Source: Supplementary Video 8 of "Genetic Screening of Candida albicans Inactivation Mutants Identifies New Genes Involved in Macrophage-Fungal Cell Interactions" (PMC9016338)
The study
The authors screen mutants of the fungus Candida albicans in co-culture with macrophages by live imaging, then delete selected genes by CRISPR and film the deletion strains with mouse or human macrophages.

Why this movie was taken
It shows the kre1 deletion mutant (Δ/Δkre1-GFP) alone with RAW 264.7 mouse macrophages, without the red wild-type strain used in mixed assays; wild type was filmed separately for comparison. KRE1 encodes a cell wall glycoprotein linked to glucan synthesis. Fungal cells express GFP (green); macrophages carry no described fluorescent label and are seen in transmitted light (grey). Single panel, 40X objective, 37 °C, 5% CO2. The recording lasts 4 h in 49 frames, which would be about 5 min apart (the interval stated for the screen, not explicitly for this movie). No scale bar or clock is visible in the two frames supplied. The caption's general text names both opy1 and kre1 mutants; its heading specifies KRE1.

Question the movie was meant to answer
How do the fungal cells and macrophages interact over 4 h, and are fungal cells taken up, when and to what extent?

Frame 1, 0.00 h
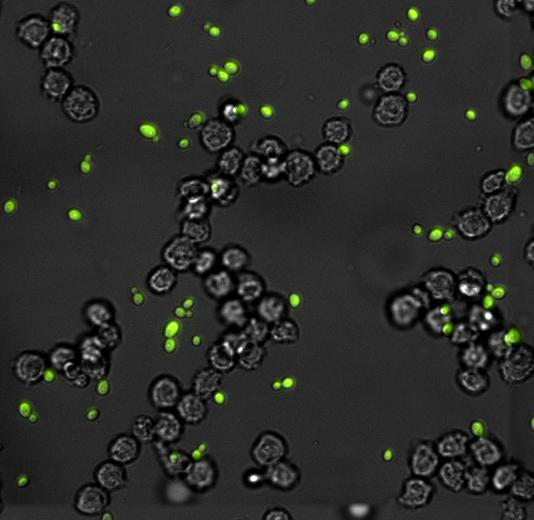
Two cell populations have just been brought together: RAW 264.7 macrophages and *Candida albicans* lacking KRE1, which fill themselves with GFP. In other work, macrophages recognise this fungus through its wall: Dectin-1 binds β-1,3-glucan, largely masked by outer mannan, while other receptors bind mannans. Binding drives actin to wrap membrane around the yeast and close it into a phagosome. The fungus can counter by switching to hyphae, favoured at 37 °C and in serum, which can stretch or pierce its captor. Kre1 is linked to glucan synthesis, so its loss could change which wall sugars are exposed, and thus binding, uptake or hyphal growth. The movie tests this over 4 h.

At the start the fungus is in yeast form: cells are ovoid, many carry a small bud, showing recent or ongoing division, and none shows a clear hypha. Most lie free between macrophages, so contact still depends on drifting or on macrophages reaching them. The macrophages are mostly rounded, in chains and clusters, with little spreading. A few yeasts already touch macrophages, and some GFP overlaps macrophage bodies, but one transmitted-light plane cannot separate engulfed yeasts from attached or overlying ones. The few small, highly refractile bodies among the macrophages are possibly dying cells.

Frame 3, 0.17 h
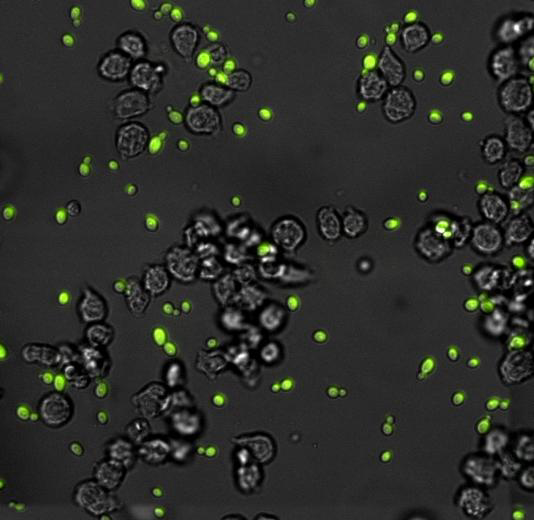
The macrophages have begun to move among the yeast, so contact now comes mainly from the macrophage side. Many free yeasts keep their places while neighbouring macrophages shift by a cell diameter or more, which rules out simple drift of the whole field. Part of this motion may still be passive, because the cells are rounded, barely attached, and partly travel as whole chains, as if rolling or being carried. Active reaching is clearer in single cells. One macrophage from the upper-left chain becomes pear-shaped and touches a large budded yeast with a thin process by 0.08 h; by 0.17 h what is probably the same cell lies beside it, rounder, with the yeast still outside. Others point toward yeast groups or gather around them. These shapes fit actin-driven protrusion and weak adhesion; attraction to fungal products is possible, but random searching could look similar.

Attachment clearly outpaces proven uptake: two yeasts overlie one macrophage, but may not be enclosed. The central chain bunches into a thicker clump. Extra yeasts have probably settled or drifted in, since ten minutes is too short for much division, and none has a clear hypha.

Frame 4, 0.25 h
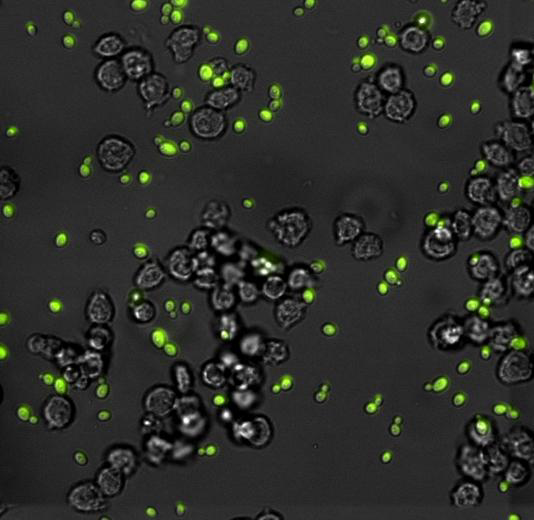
Contact is proving reversible: macrophages touch yeasts and then part from them, so binding does not yet commit them to closing a phagosome. The upper-left macrophage that had reached the large budded yeast now sits clear of it, with the yeast still outside. In the upper-right group, the pear-shaped macrophage has probably retracted and rounded up, leaving its bright yeast free. Weak binding to the altered wall could explain this, but so could ordinary early probing, or yeasts too loosely settled to be gripped; wild type would be the test.

Of the yeasts overlying the right-hand macrophage, at least one now projects beyond its edge, favouring attachment over enclosure there. A lower-right macrophage now lies under or around a yeast, making it a candidate for uptake.

The central clump stays piled, with many of its cells stacked out of the focal plane, while several macrophages at its edges acquire ruffled, angular margins, probably actin-driven as they settle and begin to spread. The yeasts still bud, without clear hyphae.

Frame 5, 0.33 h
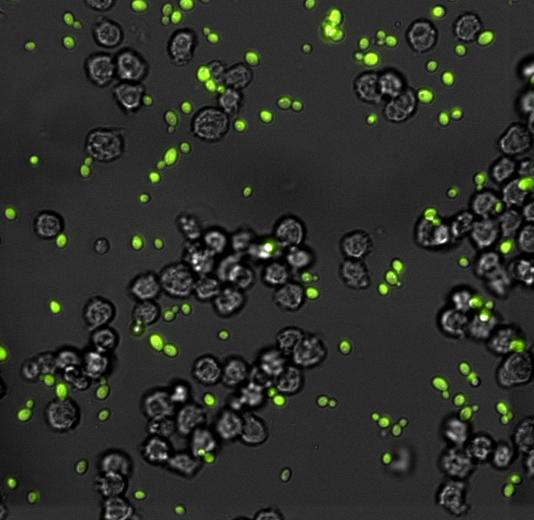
Macrophages are leaving the central pile and coming to rest on the dish, and as they spread out they let go of yeasts they seemed to hold. At 0.25 h many cells were stacked and blurred out of the focal plane. Now most are sharp and side by side, and the pile has split into two bands with a clear gap. Settling and crawling probably both contribute, since neighbours move in different directions while many free yeasts hold position.

This re-sorting tests earlier contacts. A yeast overlying the macrophage that bridged the two bands now appears to lie alone in the gap, so it was probably never enclosed. The lower-right uptake candidate also weakens: the shifted macrophages there no longer clearly overlie GFP. Conversely, a macrophage at the bottom of the lower band now overlaps a formerly free budding pair, a new contact.

A compact yeast clump at the top has appeared too fast for division, so it settled or drifted in. No hyphae are clear, and uptake remains unproven.

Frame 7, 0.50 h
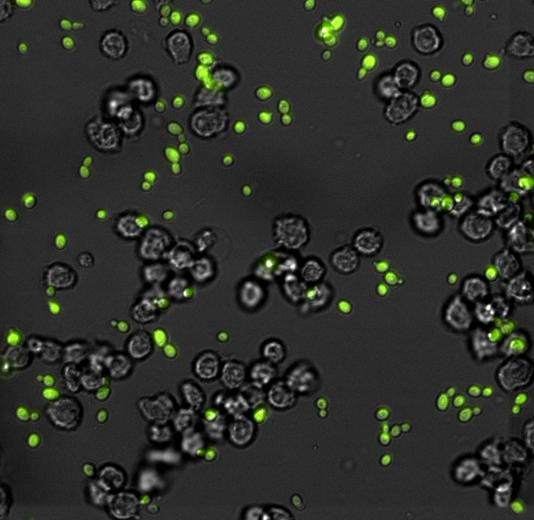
At least one macrophage has now moved right over a yeast it was touching, the strongest uptake candidate so far. In the right-hand cluster, a yeast at a macrophage's edge at 0.33 h lay within its outline by 0.42 h and is now near its middle, with cytoplasm apparently surrounding it. The yeast itself has hardly moved, so the macrophage slid or spread over it rather than drawing it inward. Actin-driven membrane closing around bound prey could look like this, and in other work takes minutes once binding is firm. A macrophage lying over or under the yeast would look the same, so enclosure would be supported only if the two now travel together.

Most contacts remain loose. On the left, a lone macrophage touching a yeast at 0.42 h has crawled away without it, and the budding pair overlapped at the bottom of the lower band now sits mainly at the macrophage's margin. Macrophages are still regrouping: the central upper band has split in two, and the upper-left trio has joined its neighbour. The yeasts still show no clear hyphae.

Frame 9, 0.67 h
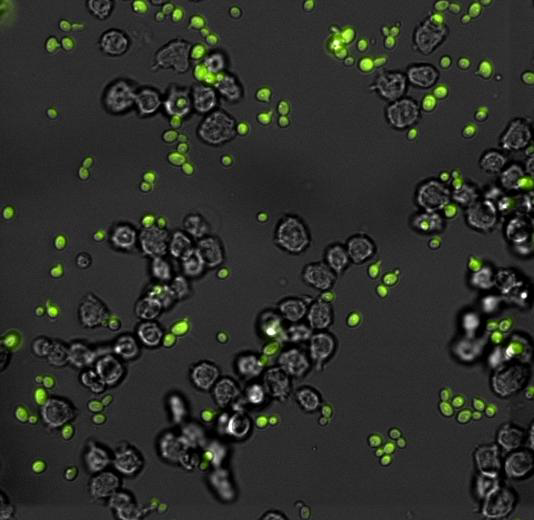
The fungus is probably starting to switch from budding to hyphal growth, while most of it is still outside macrophages. Several free yeasts now carry a narrow, pointed outgrowth, including cells in the upper centre, one near the left edge and one in the small group right of centre. These could be early germ tubes, built by polarised secretion at one site; in other work they emerge within about an hour at 37 °C in serum. Small new buds could look alike, so sustained elongation without a neck constriction must decide. If they are germ tubes, losing Kre1 has not blocked their initiation.

Macrophages are spreading and polarising, some becoming triangular or elongated with a yeast at the margin. Two new uptake candidates appear, each with GFP within its outline: one in the upper-left chain, one in the right-hand cluster. The earlier candidate did not travel with its yeast. By 0.58 h the macrophage had moved aside and left the yeast largely bare in the same place, so it had probably only lain across it; a macrophage overlaps that yeast again now. The central groups have rejoined into a loose chain.

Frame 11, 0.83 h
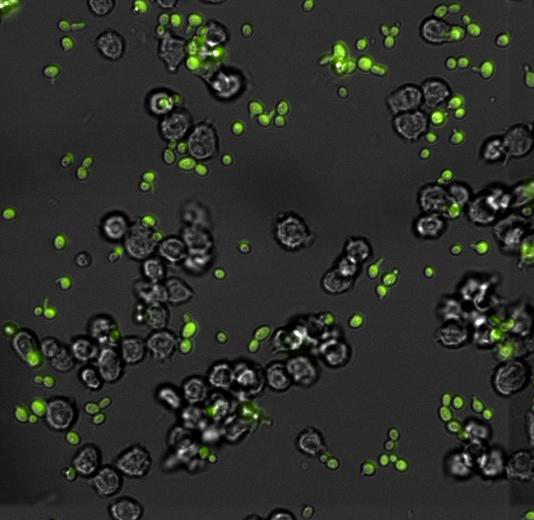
Some macrophages now hold yeasts firmly enough to carry them, while the free fungus continues toward hyphal growth. At the left edge, an elongated macrophage and a GFP-filled yeast have moved inward together, with the yeast now overlapping one end. This is the best support yet for firm capture, though enclosure is not proven. At upper right, a macrophage margin seems to curve around a yeast at its pole, possibly a phagocytic cup. In the lower central cluster, macrophages moved onto a formerly free budding pair, now blurred among ruffled membrane.

Other contacts fail. The smaller right-hand candidate from 0.67 h now lacks GFP, so that yeast was probably overlying or attached. The upper-left candidate probably failed too: when its chain broke up at 0.75 h, its yeast group lay free in the gap with no cell apparently missing. By 0.83 h another contact has formed there, a rounded macrophage overlapping GFP above five free yeasts.

Thin outgrowths have lengthened on several free yeasts, notably at left and right of centre, strengthening the germ-tube reading. Polarised growth thus appears to begin without Kre1 and without engulfment.

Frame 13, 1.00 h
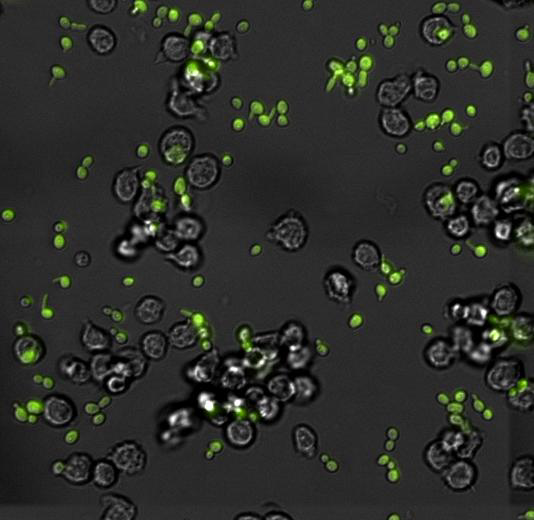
Phagocytosis now appears to be completing: several macrophages have gone from gripping yeast to holding it within a rounded body. The upper-right macrophage gives the clearest sequence. Its margin curved around a yeast at 0.83 h, the yeast lay inside the outline by 0.92 h, and it is still there now that the cell is round. This supports the phagocytic-cup reading, with actin probably driving membrane over the prey within about five to ten minutes. The left-edge macrophage also rounds up around its yeast, and one in the right-hand cluster has kept a formerly marginal yeast within its outline since 0.92 h. A macrophage below the upper-left clump newly overlaps GFP, but it may only be lying over yeast.

Free yeasts are extending germ tubes. Those at left and upper left have lengthened, and one on the budding pair left of the central cluster is now clear. Without Kre1, the fungus can evidently be captured and still polarise, but many cells remain outside, so uptake is partial.

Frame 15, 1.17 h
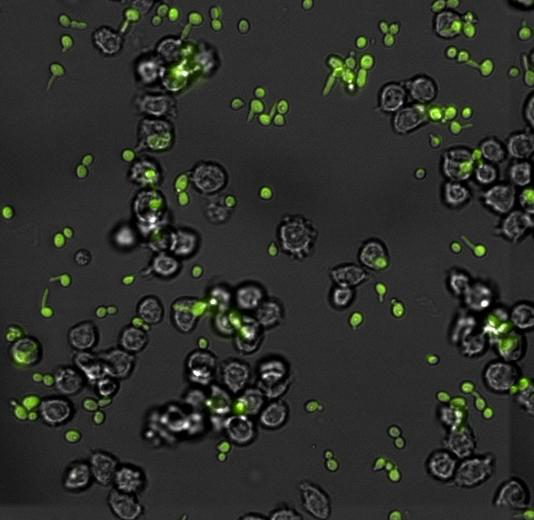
Capture is spreading to fungi already making germ tubes, so filamentation has not yet protected them. Right of centre, a macrophage touched the small germ-tube-bearing group at 1.08 h, and one yeast now lies within its rounded outline, probably engulfed within ten minutes. Two neighbours remain outside. At the upper edge of the central cluster, another macrophage instead lies along a germ tube, leaving the mother yeast at its margin. It may be engulfing the filament tip-first, but overlap could look similar.

Earlier captures also look firmer. The macrophage below the upper-left clump has moved with its GFP, so at 1.00 h it was probably more than lying over yeast. The upper-right and left-edge macrophages retain theirs.

Macrophages in the central cluster have separated into two groups, both still associated with fungus. Free germ tubes lengthen modestly, notably right of centre, while many yeasts remain outside.

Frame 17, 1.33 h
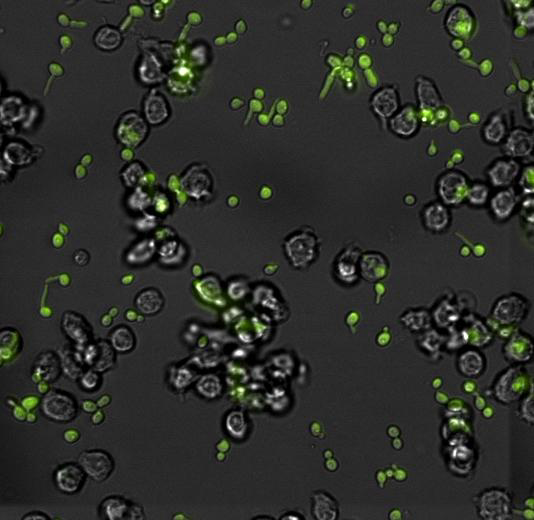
Several macrophages are now consolidating their captures, and at least one is probably taking in further prey. The upper-right macrophage, which already held a yeast, had two more at its margin at 1.17 h. By 1.33 h those two are no longer outside, and GFP fills much of the enlarged, oval cell, suggesting repeated uptake within about ten minutes. The macrophage below the upper-left clump and the one at the left edge have each moved while keeping their GFP, further supporting firm capture.

The macrophage lying along a germ tube has shifted and stretched, and the GFP moved with it, now tracing its margin. The fungus is thus firmly bound, but complete enclosure remains unproven. In the upper-right trio, macrophages and a row of yeasts have drawn together, possibly by pulling.

Overlap still misleads: a macrophage below the upper-left chain left its yeast behind. Free fungi keep extending, and two germ tubes near the left edge now nearly meet. The central groups have piled together again, obscuring uptake there.

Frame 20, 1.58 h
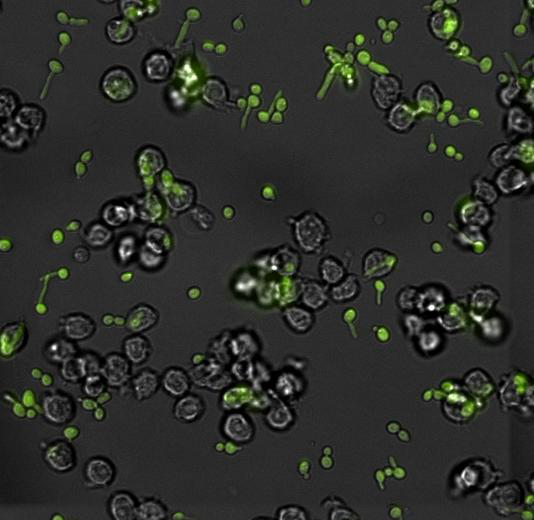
Macrophages are now pulling in prey along several fronts, and engulfed fungus may be filamenting inside them. Left of centre, a lone macrophage overlapped the rim of a budding yeast at 1.42 h, touched little more than its bud at 1.50 h, then held GFP within its outline by 1.58 h with that yeast gone. Its neighbouring pair stayed outside, so a loose early contact can still end in uptake, and closure probably takes about five minutes. At lower right, a macrophage has gathered several yeasts into its rounded body, with others at its edge. At right, macrophages have moved over a free germ-tube-bearing group, leaving one yeast at their margin, with enclosure uncertain.

Right of centre, the macrophage that took up a yeast at 1.17 h has become angular, with a GFP streak running into its corner. The left-edge macrophage has also elongated along its GFP. Germ tubes growing inside could be stretching both, although crawling could also reshape them.

Free germ tubes right of centre keep lengthening, and many yeasts remain outside.

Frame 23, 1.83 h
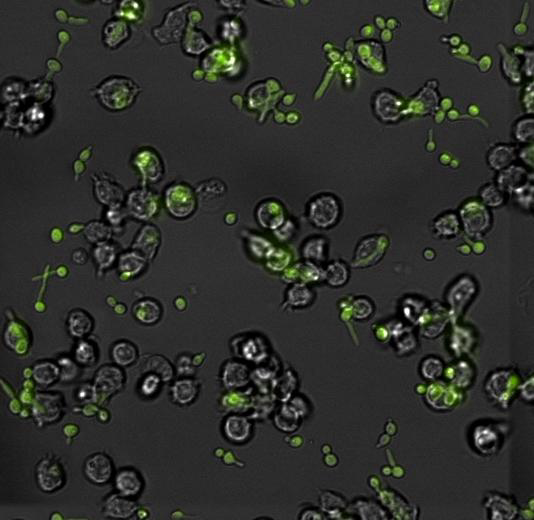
Macrophages are now taking up yeast quickly once they grip it, and the case for growth inside them strengthens. Just above the central cluster, a formerly free yeast sat on a macrophage's margin at 1.75 h and lies within its rounded outline by 1.83 h. Beside the upper-right fungal clump, a macrophage that crawled in now holds GFP where two yeasts were free.

Germ tubes seem to make the job harder. Right of centre, a macrophage reached a germ-tube-bearing yeast and dragged it against its neighbour, but both remain largely outside. In the upper-centre group, another overlaps several fungi, with a filament still projecting, so enclosure looks incomplete.

The macrophage holding a GFP streak is now spindle-shaped, the streak running nearly pole to pole; an elongating internal hypha probably stretches it, though crawling may contribute. No rupture is evident. Near the left edge, free germ tubes have grown across each other.

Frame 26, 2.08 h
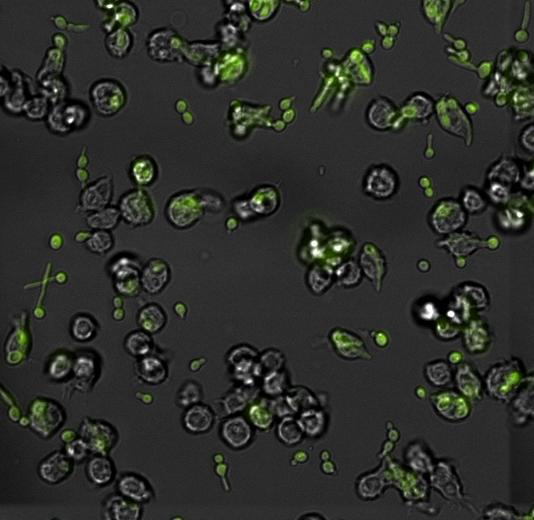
Macrophages are now engulfing fungi that already carry germ tubes, and here the filament delayed closure only briefly; in other work, hyphal length slowed engulfment only above about 20 µm [PMC3305454]. Right of centre, the macrophage that had dragged one germ-tube-bearing yeast against its neighbour had probably taken in both yeast bodies by 1.92 h: neither remained outside, and only the neighbour's filament still projected. The cell then became a teardrop and by 2.08 h pointed, with GFP reaching its tip. Membrane probably advanced along that filament from the yeast end, though a sealed phagosome cannot be confirmed.

At upper right, a macrophage crawled in and by 2.08 h overlay a row of free yeasts, leaving one at its margin. At the left edge and bottom right, others also gained GFP as neighbouring yeasts disappeared, though filaments still project at the bottom.

The older spindle-shaped macrophage keeps its yeast at one pole and a filament running to the other, strengthening the internal-hypha reading; no rupture is evident. Capture still fails in places: one bright yeast was left behind by the right-hand cluster.

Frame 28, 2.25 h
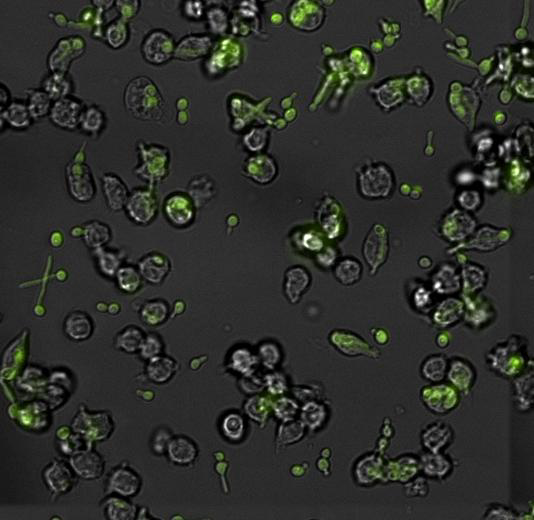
Macrophages are still closing around gripped prey within five to ten minutes, but each end of a contact can have its own outcome. On the right, the ragged macrophage with two yeasts at its margins stretched toward one and held it inside its tip by 2.17 h, where it stays; the other is still outside. In the upper-left chain, a yeast projecting from a macrophage's end now lies within its rounded outline.

Below that chain, a macrophage that had only sat beside a germ-tube-bearing pair by 2.17 h has lengthened over the lower yeast, leaving the upper one and its filament protruding. This partial cup supports wrapping from the yeast end, with actin probably advancing membrane along the fungus.

At the left edge, macrophages converge on filamentous fungi, though crowding hides enclosure. The spindle- and teardrop-shaped macrophages keep their internal GFP without evident rupture. The budding yeast beside the teardrop remains free, so proximity alone does not ensure capture.

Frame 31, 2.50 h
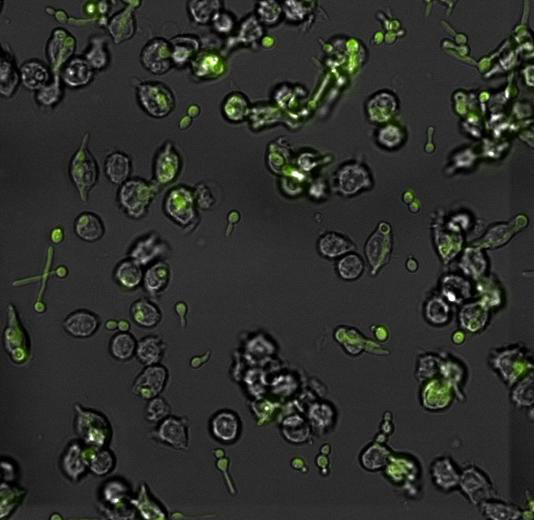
Macrophages are completing several stalled contacts. Below the upper-left chain, the macrophage that had only partly wrapped a germ-tube-bearing pair became spindle-shaped by 2.33 h, with GFP inside and its pointed end following the filament. This supports the yeast-end-first wrapping proposed earlier. Farther down the left side, one macrophage drew a marginal yeast within its outline by 2.50 h, and another now holds GFP where a free yeast with a short outgrowth had been. In the upper centre, macrophages converged on the germ-tube-bearing group and the nearby filament cluster, but piling hides enclosure.

Capture still depends on grip: right of centre, a macrophage touched a budding yeast from 2.33 to 2.42 h, then withdrew without it.

The teardrop-shaped macrophage has drawn back toward the yeast end, leaving two filaments projecting well past its body. This fits its having caught two germ-tube-bearing fungi. Their enclosure may have been incomplete, or the hyphae may be outgrowing it; a thin membrane sleeve could also remain. The older spindle-shaped macrophage shows no evident rupture.

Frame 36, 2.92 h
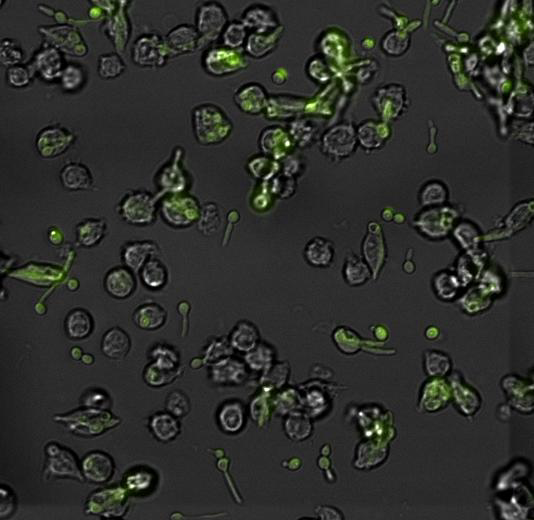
Macrophages are still completing captures, and one has drawn a long captive back into a compact body. Below the upper-left chain, the macrophage that became spindle-shaped over a germ-tube-bearing pair kept that shape until 2.75 h, turned boxy by 2.83 h and is now rounded, with GFP still inside. It may have bent the filament, as macrophages fold hyphae in other work [PMC8053999], although reorientation or a shorter filament could explain this. A spindle shape is therefore reversible.

In the upper left, another macrophage crawled to a free budding pair by 2.83 h. By 2.92 h the pair was gone and the macrophage held GFP, suggesting uptake of both within five minutes. At the left edge, a fungus-laden macrophage reached the crossing germ tubes and stretched along one, while the other remains largely outside.

The former teardrop still leaves both filaments exposed. Several free germ tubes keep lengthening, so capture remains partial; the older spindle-shaped macrophage shows no rupture.

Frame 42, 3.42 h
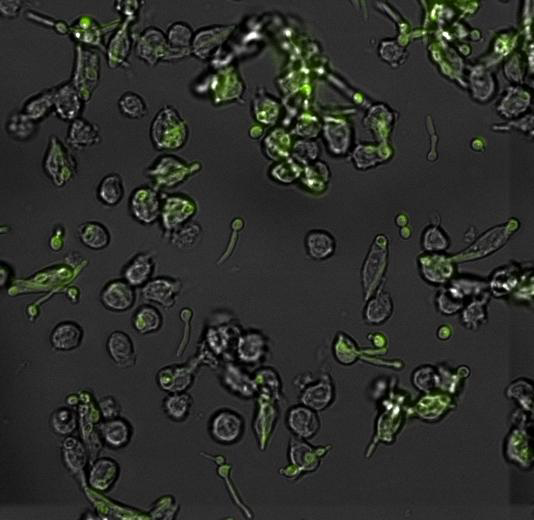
Captured fungi are probably filamenting in more macrophages, while uptake continues among those still free. The older spindle-shaped macrophage right of centre has lengthened further, another at the right is drawn out with its yeast at one pole, and one below the central pile has become a tapered spindle around a GFP streak. Internal hyphae could be stretching all three, though crawling may contribute; none visibly ruptures. The macrophage below the upper-left chain joins them again. It was pointed by 3.00 h and is now tapered, shorter than its first spindle, with a GFP filament reaching its tip. Rounding up at 2.92 h was thus brief: any bending of its captive was partial, or the hypha has grown or swung straight since.

A short germ-tube-bearing fungus beside the right-hand cluster vanished by 3.08 h as a macrophage that had touched its filament tip moved over it, probably engulfing it. Near the bottom, one macrophage gripped two neighbouring fungi by 3.33 h, but both still protrude. At the upper central cluster, a yeast has sat against macrophages since 3.08 h without clear enclosure. The former teardrop still leaves both filaments exposed, and free germ tubes keep extending.

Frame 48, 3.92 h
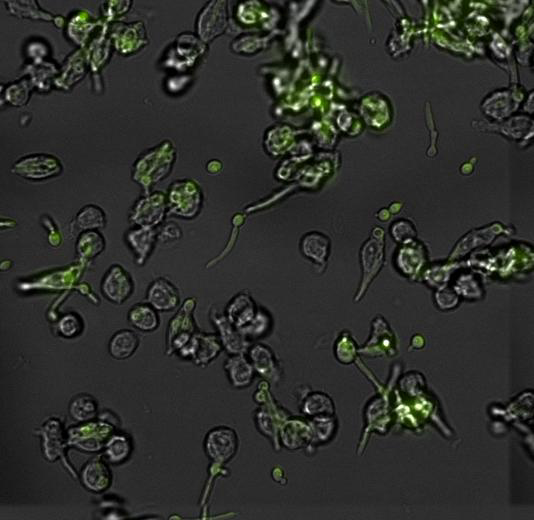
The contest is now dynamic at both ends: macrophages still seize filamentous fungi, while long hyphae project from macrophage groups. Left of the central pile, a macrophage that had gripped the filament tip of a free germ-tube-bearing fungus since about 3.58 h advanced along it from 3.83 h and now stretches around it, yeast at one pole, so wrapping need not start at the yeast. A macrophage that had lingered beside the older spindle lies across the budding yeast next to the former teardrop by 3.92 h, though overlap alone does not show engulfment.

Below the upper central cluster, a hypha appeared within five minutes, too fast for growth, then swung back and forth as its macrophages moved; probably it rotated into view. The former teardrop's longer filament has met the lower-right cluster since 3.50 h, and others now protrude there.

Below the central pile, the tapered spindle proves to hold at least two fungi: two yeast bodies now lie bare beyond its end, while a macrophage body still lies along their filaments, suggesting incomplete capture or partial escape; rupture is unproven. The yeast beside the upper cluster was left behind, and the bottom macrophage has gripped a germ-tube-bearing fungus since 3.58 h without enclosing it. The older spindle remains intact.

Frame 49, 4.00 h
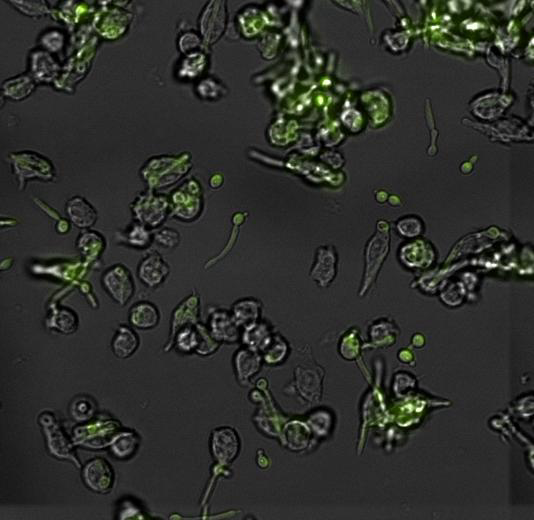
Contact is still reversible at the end of the recording: the budding yeast beside the former teardrop was probably only overlapped at 3.92 h, not engulfed. Its macrophage has rounded up and withdrawn, and a budding yeast is again outside, next to another that was never covered.

Below the upper central cluster, the macrophages have turned their long hypha away from the free germ-tube-bearing fungus, which stayed put. The two were therefore not firmly attached. The hypha now lines up with GFP running through the macrophage group, suggesting one long fungus only partly wrapped, which the cells move like a rigid rod.

Other outcomes hold: the macrophage left of the central pile keeps its stretched grip on the germ-tube-bearing fungus, the bottom one still grips without enclosing, and the older spindle shows no rupture.

Over 4 h, fungi without Kre1 were thus captured and apparently engulfed from about 1 h, yet still formed hyphae, and some remain free. Whether uptake is altered requires the wild-type comparison.

